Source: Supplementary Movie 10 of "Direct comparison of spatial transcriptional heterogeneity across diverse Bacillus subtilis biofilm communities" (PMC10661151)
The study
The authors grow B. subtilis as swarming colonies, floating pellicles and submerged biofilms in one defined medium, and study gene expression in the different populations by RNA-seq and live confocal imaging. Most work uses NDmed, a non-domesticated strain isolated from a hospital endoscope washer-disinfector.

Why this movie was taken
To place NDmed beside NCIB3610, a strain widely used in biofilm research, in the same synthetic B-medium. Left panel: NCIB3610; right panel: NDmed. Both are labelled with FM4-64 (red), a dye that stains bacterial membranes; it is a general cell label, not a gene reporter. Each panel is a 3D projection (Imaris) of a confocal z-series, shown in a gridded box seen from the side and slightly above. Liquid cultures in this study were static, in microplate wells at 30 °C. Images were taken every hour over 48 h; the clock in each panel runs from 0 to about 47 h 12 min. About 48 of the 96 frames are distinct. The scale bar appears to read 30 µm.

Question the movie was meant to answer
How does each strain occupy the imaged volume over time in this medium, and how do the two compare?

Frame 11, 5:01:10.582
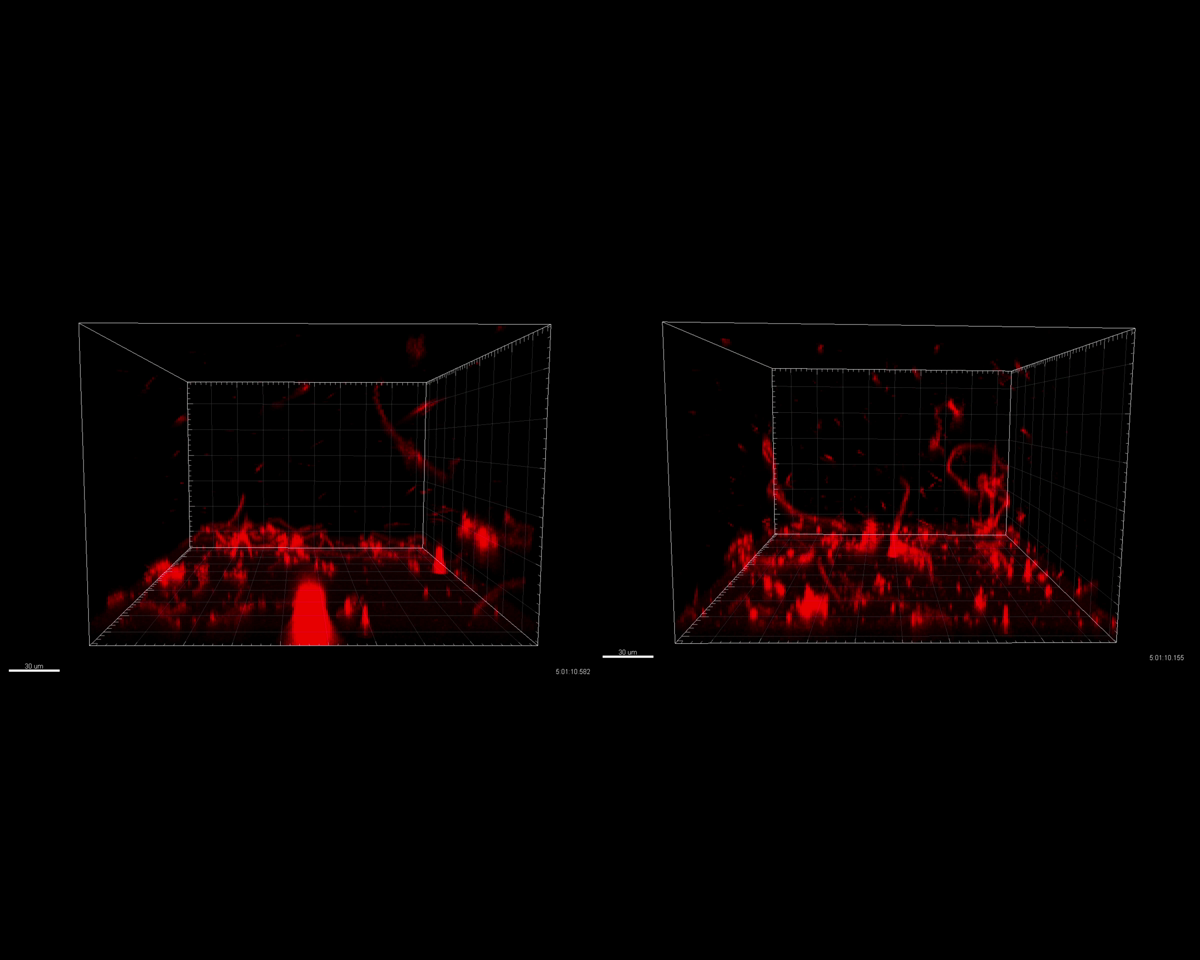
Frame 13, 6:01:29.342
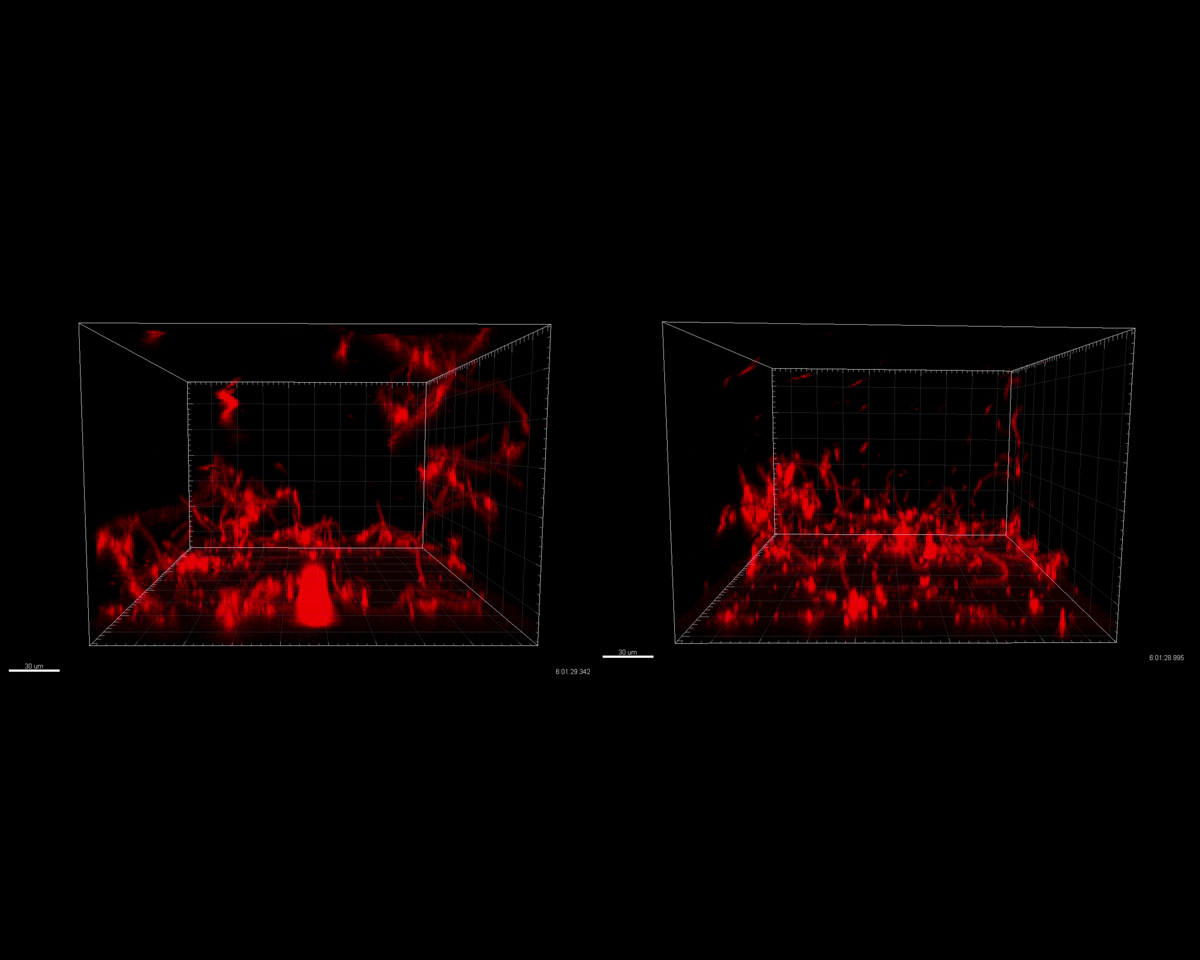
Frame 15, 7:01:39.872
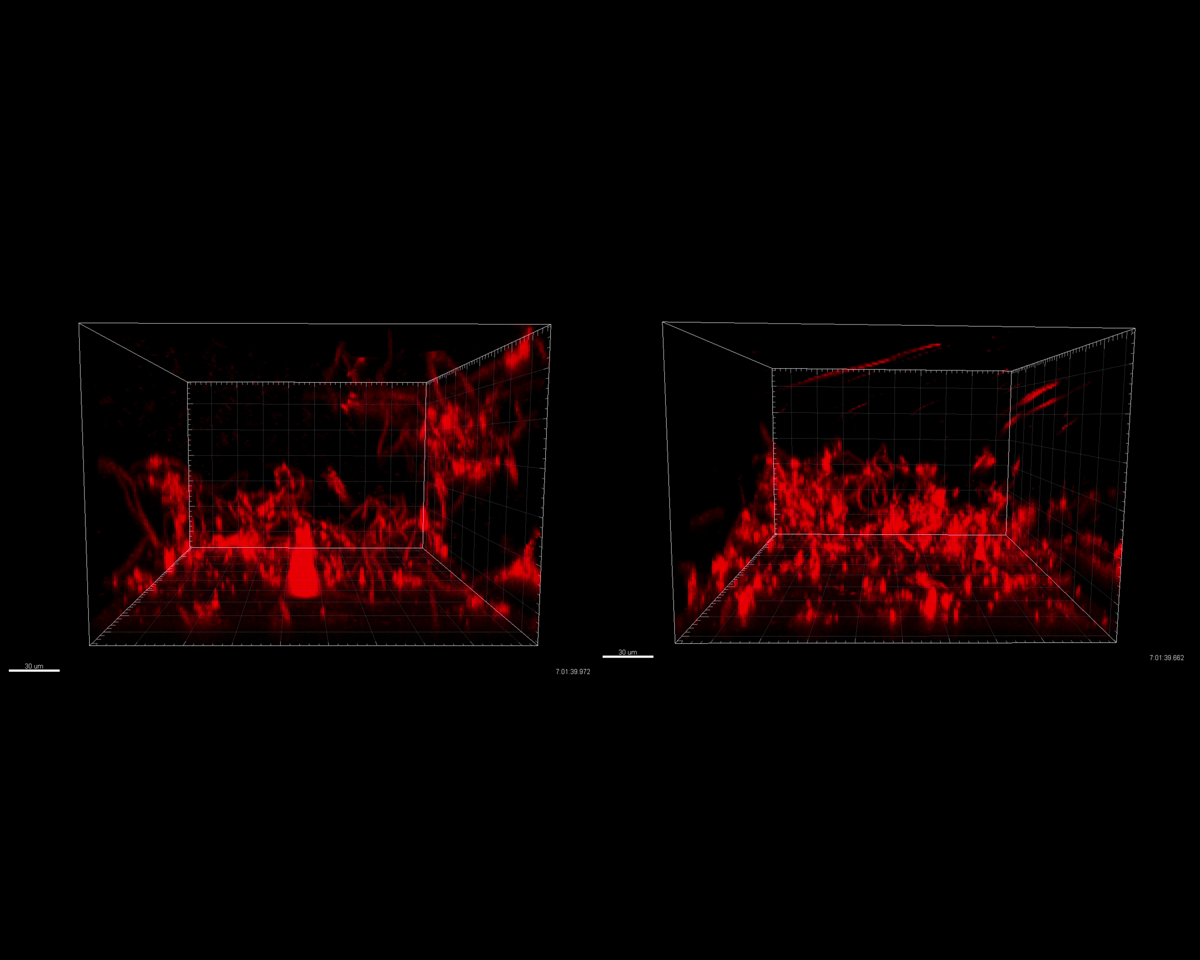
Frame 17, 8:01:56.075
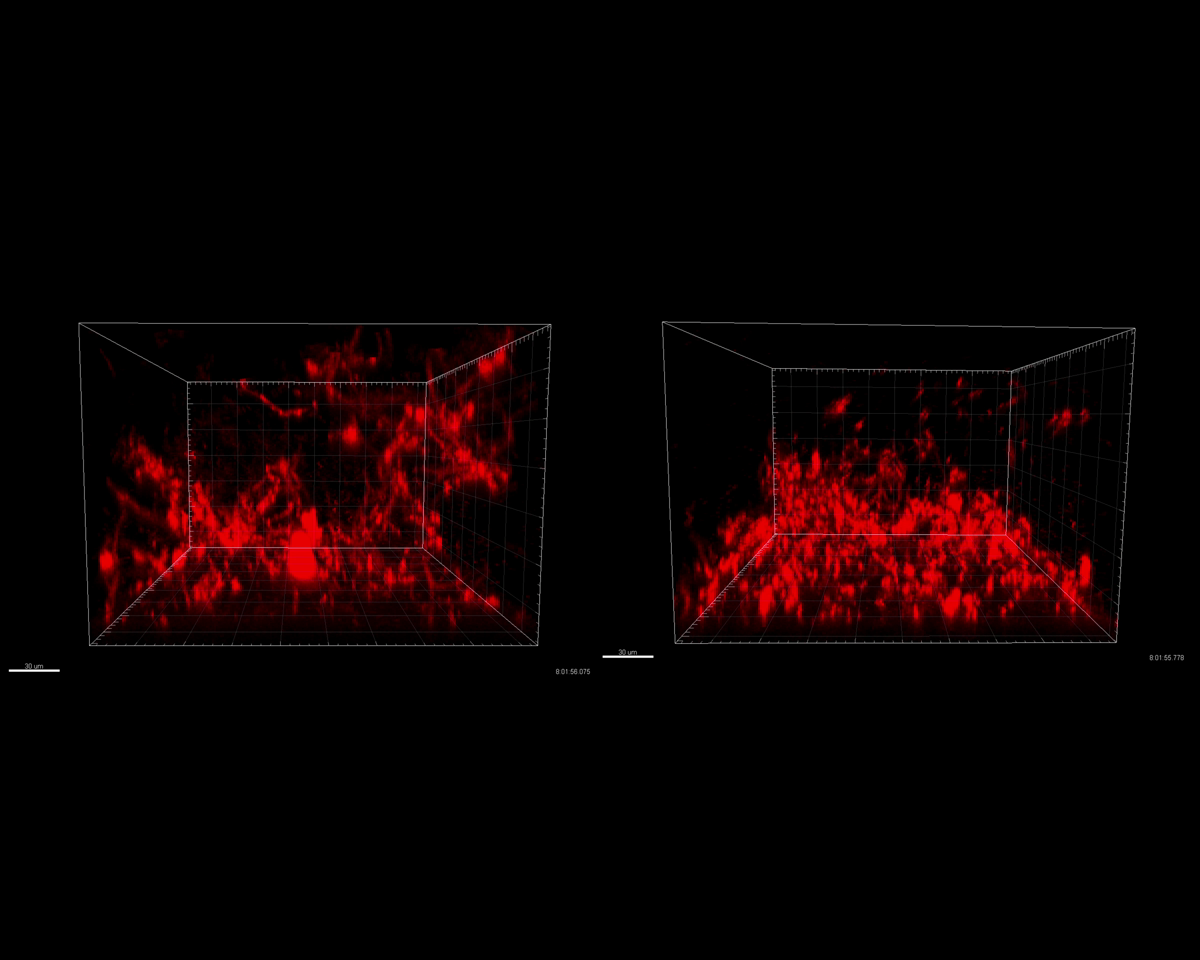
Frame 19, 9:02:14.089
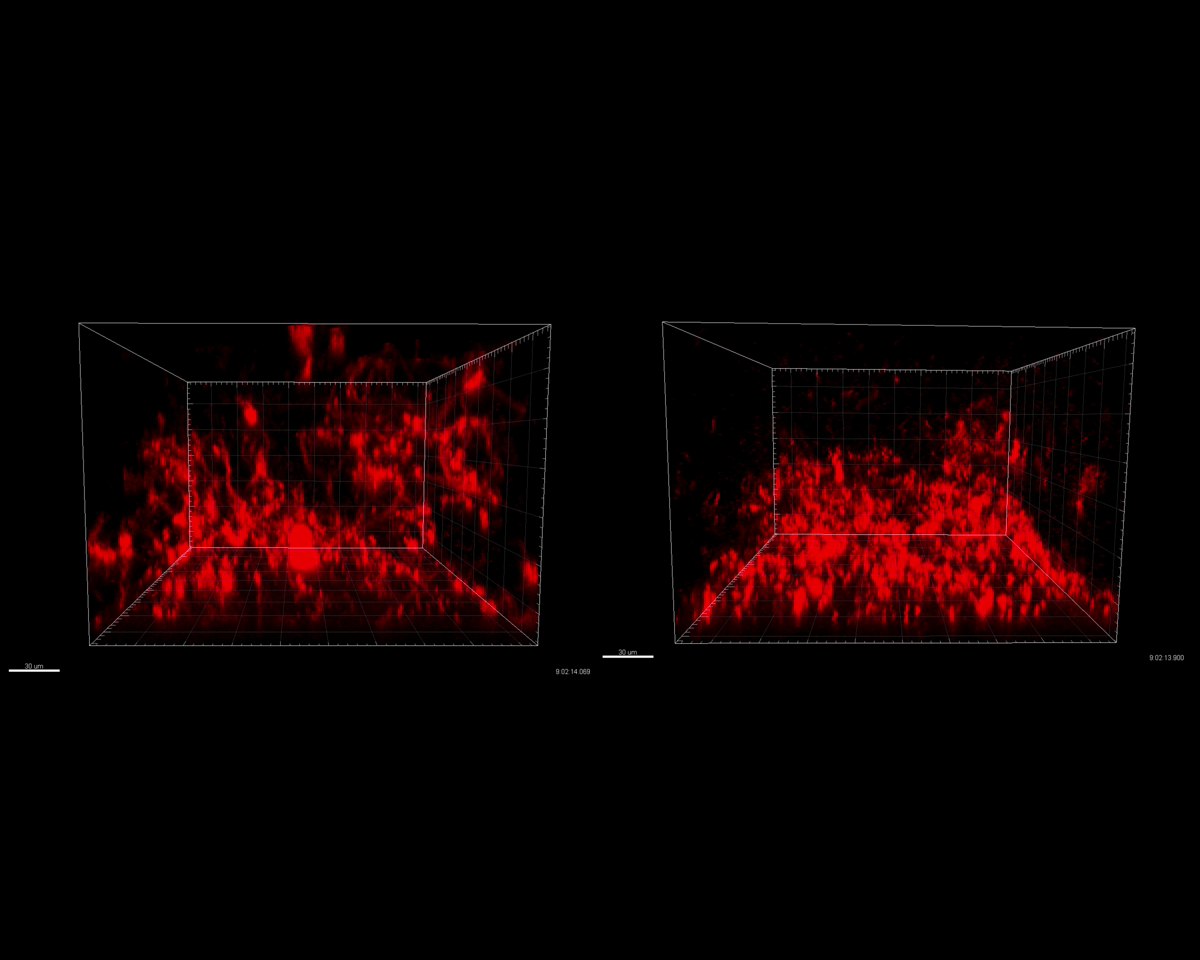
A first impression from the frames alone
NCIB3610's high chain mesh may hang from above or arrive as a raft, rather than grow up from the floor. Seen: at 5 h one long filament hangs high in the liquid. By 6 h a thick mesh reaches the top of the volume with clear liquid beneath much of it, and at 7-8 h it links down to the back of the floor. One hour is too short for division to build it from the strands previously in view, and the field also shifted. Inference: the mesh could be a floating chain raft, growth off a nearby wall, or the lower end of a network hanging from surface growth. Submerged and air-interface populations would then be joined early instead of being seeded separately. NDmed shows nothing comparable.

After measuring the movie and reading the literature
Tall bacterial mesh slid into a drifting view
In the one well filmed for this strain, a tall tangle of bacterial chains seems to appear in mid-liquid within an hour, but the field of view was sliding sideways at that time and the tangle most likely slid in from just outside it; where it was anchored cannot be seen.

First the limits. This is one event in one NCIB3610 well. Its anchorage cannot be tested in a projection, and rigid tracking of the mesh between 5 and 8 h failed its own null.

The mesh itself is real. The upper right of the volume holds almost nothing at 4 h, a bent strand at 5 h and a thick tangle at 6 h; red area there rises eightfold in an hour while the floor rises 1.6-fold. Its main piece ends above the floor at every threshold tried, then joins it in projection an hour later. The NDmed well shows nothing of that size. The first reader was right that division of visible strands cannot have built it.

What was noted only in passing is the main point: the field was sliding. A debris cone enters at the front edge at 5 h and lies 110 um deep by 9 h in a 185 um field. The NDmed floor shifts at similar hourly rates in 5 of 5 intervals, which points to stage or plate. If the mesh had simply come in with the newly entered strip, its pixels should crowd the near face. They do: 11% and 30% are forced within 30 and 60 um, against 10-14% and 28-33% expected for that strip and 2% and 7% for an even spread. From 8 to 9 h the mesh also recedes as the floor does. So I hold at about 75% that it was carried into view, not built or delivered within the hour.

What it was attached to is less certain. Floor-rooted bundles of this kind are known from the same laboratory, and woven strings in liquid by 8 h are cited elsewhere. I put a rooted bundle at about 50%. A raft lodged on floor chains (28%) remains open: there is a gap beneath at 6 h, and small clusters float in 2 of 5 NDmed movies. Drift alone does not separate these two.

Hanging from the air surface is unlikely (4%). The box covers about the lowest 130 um of a 2.5 mm column, so its top is not the liquid's top, and the paper's mature columns show a near-empty gap; neither tests 6 h.

The paper, in the passages and figures examined, reports neither mesh nor drift. No strain difference can be claimed from one well each. The practical message is that occupancy over 4-9 h in this movie mixes growth with field replacement in both panels. The deposited stacks, drift-corrected, would show whether the mesh has a root.

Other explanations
Origins, with (b) summing to about 100%.
1. Chain raft that formed in the liquid and lodged on floor chains, in or outside the field: about 28%. For: gap below, link-up at 7 h, failed rigid match at 5-8 h, small rafts in 2 of 5 NDmed movies. Against: hours at height without visible support; published sinking rate.
2. Growth in place from floor strands in view: about 10%. For: bent strand and low clump at 5 h. Against: x7.9 in an hour against x1.4-1.6 for the floor.
3. Growth off a nearby wall: about 8%. For: one-sided. Against: no wall seen; well position not stated in passages read.
4. Lower end of a network hanging from the air surface: about 4%. Against: the box covers only about 130 um (my perspective estimate) of a roughly 2.5 mm column; Supplementary Fig. 14 shows a near-empty gap at its imaged time for 1 of 1 NCIB3610 column, as does Fig. 2b for NDmed at 24 h. Neither tests 6 h. Published dangling filaments come after the pellicle has formed.
5. Pure rendering artefact: not credible, since strands evolve over many hours.
Coherent flow early in this well (alignment 0.96 at 0 h) argued against a free raft, but had faded by 6-7 h (0.32, 0.23), so I give it little weight.

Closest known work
Nearest opened: PMC3022735 (passages): submerged B. subtilis in microplates, intertwined bundles rise from the floor mat and congregate, over 300 um in NDmed. Same kind of structure; differs in 48 h fixed time, TSB, and smaller clusters in the other strains.
PMC6499031 (opened, passages): cites Kobayashi 2007 for chains at 6 h and woven strings at 8 h in the liquid before the pellicle; dangling filaments later; sinking rates. Same timing, no floor view. Kobayashi 2007 itself was not opened.
PMC5884953 (opened, passages): NCIB3610 matrix-bearing aggregates in static liquid that help found the pellicle; supports that suspended aggregates exist, but at 10-20 h and going up.
PMC9005697 (opened, passages): PS-216; submerged biofilm appears before pellicle; tasA-mutant sediment can float at neutral buoyancy.
PMC8003051 (opened, passages): same group, NCIB3610 against NDmed, 11 against 14 um3/um2, no thick NCIB3610 pellicle at 24 h, no early time-lapse.
Left as new: only an early (6 h) tall chain mesh beside the field in one NCIB3610 well in B-medium.

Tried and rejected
Rigid-motion matching: above its null only for 8 to 9 h; 5 to 6 h marginal; 6 to 8 h failed. A check returned no output. Scaled overlay: by eye the right arm seems to follow the floor from 7 to 8 h, but the number does not beat the null, so not used. Saturated-blob tracking merged the cone with biomass; a fixed-column trace replaced it, whose 10-11 h values (82, 99 um) are unreliable. Upper-blob counts in other movies are inflated in Movie 5 by haze and dead-cell clouds and blind to dim clumps in Movies 8 and 9. The flow argument was downgraded. NDmed early shift (38 um, 0 to 1 h) has no NCIB3610 counterpart, against a wholly common drift.

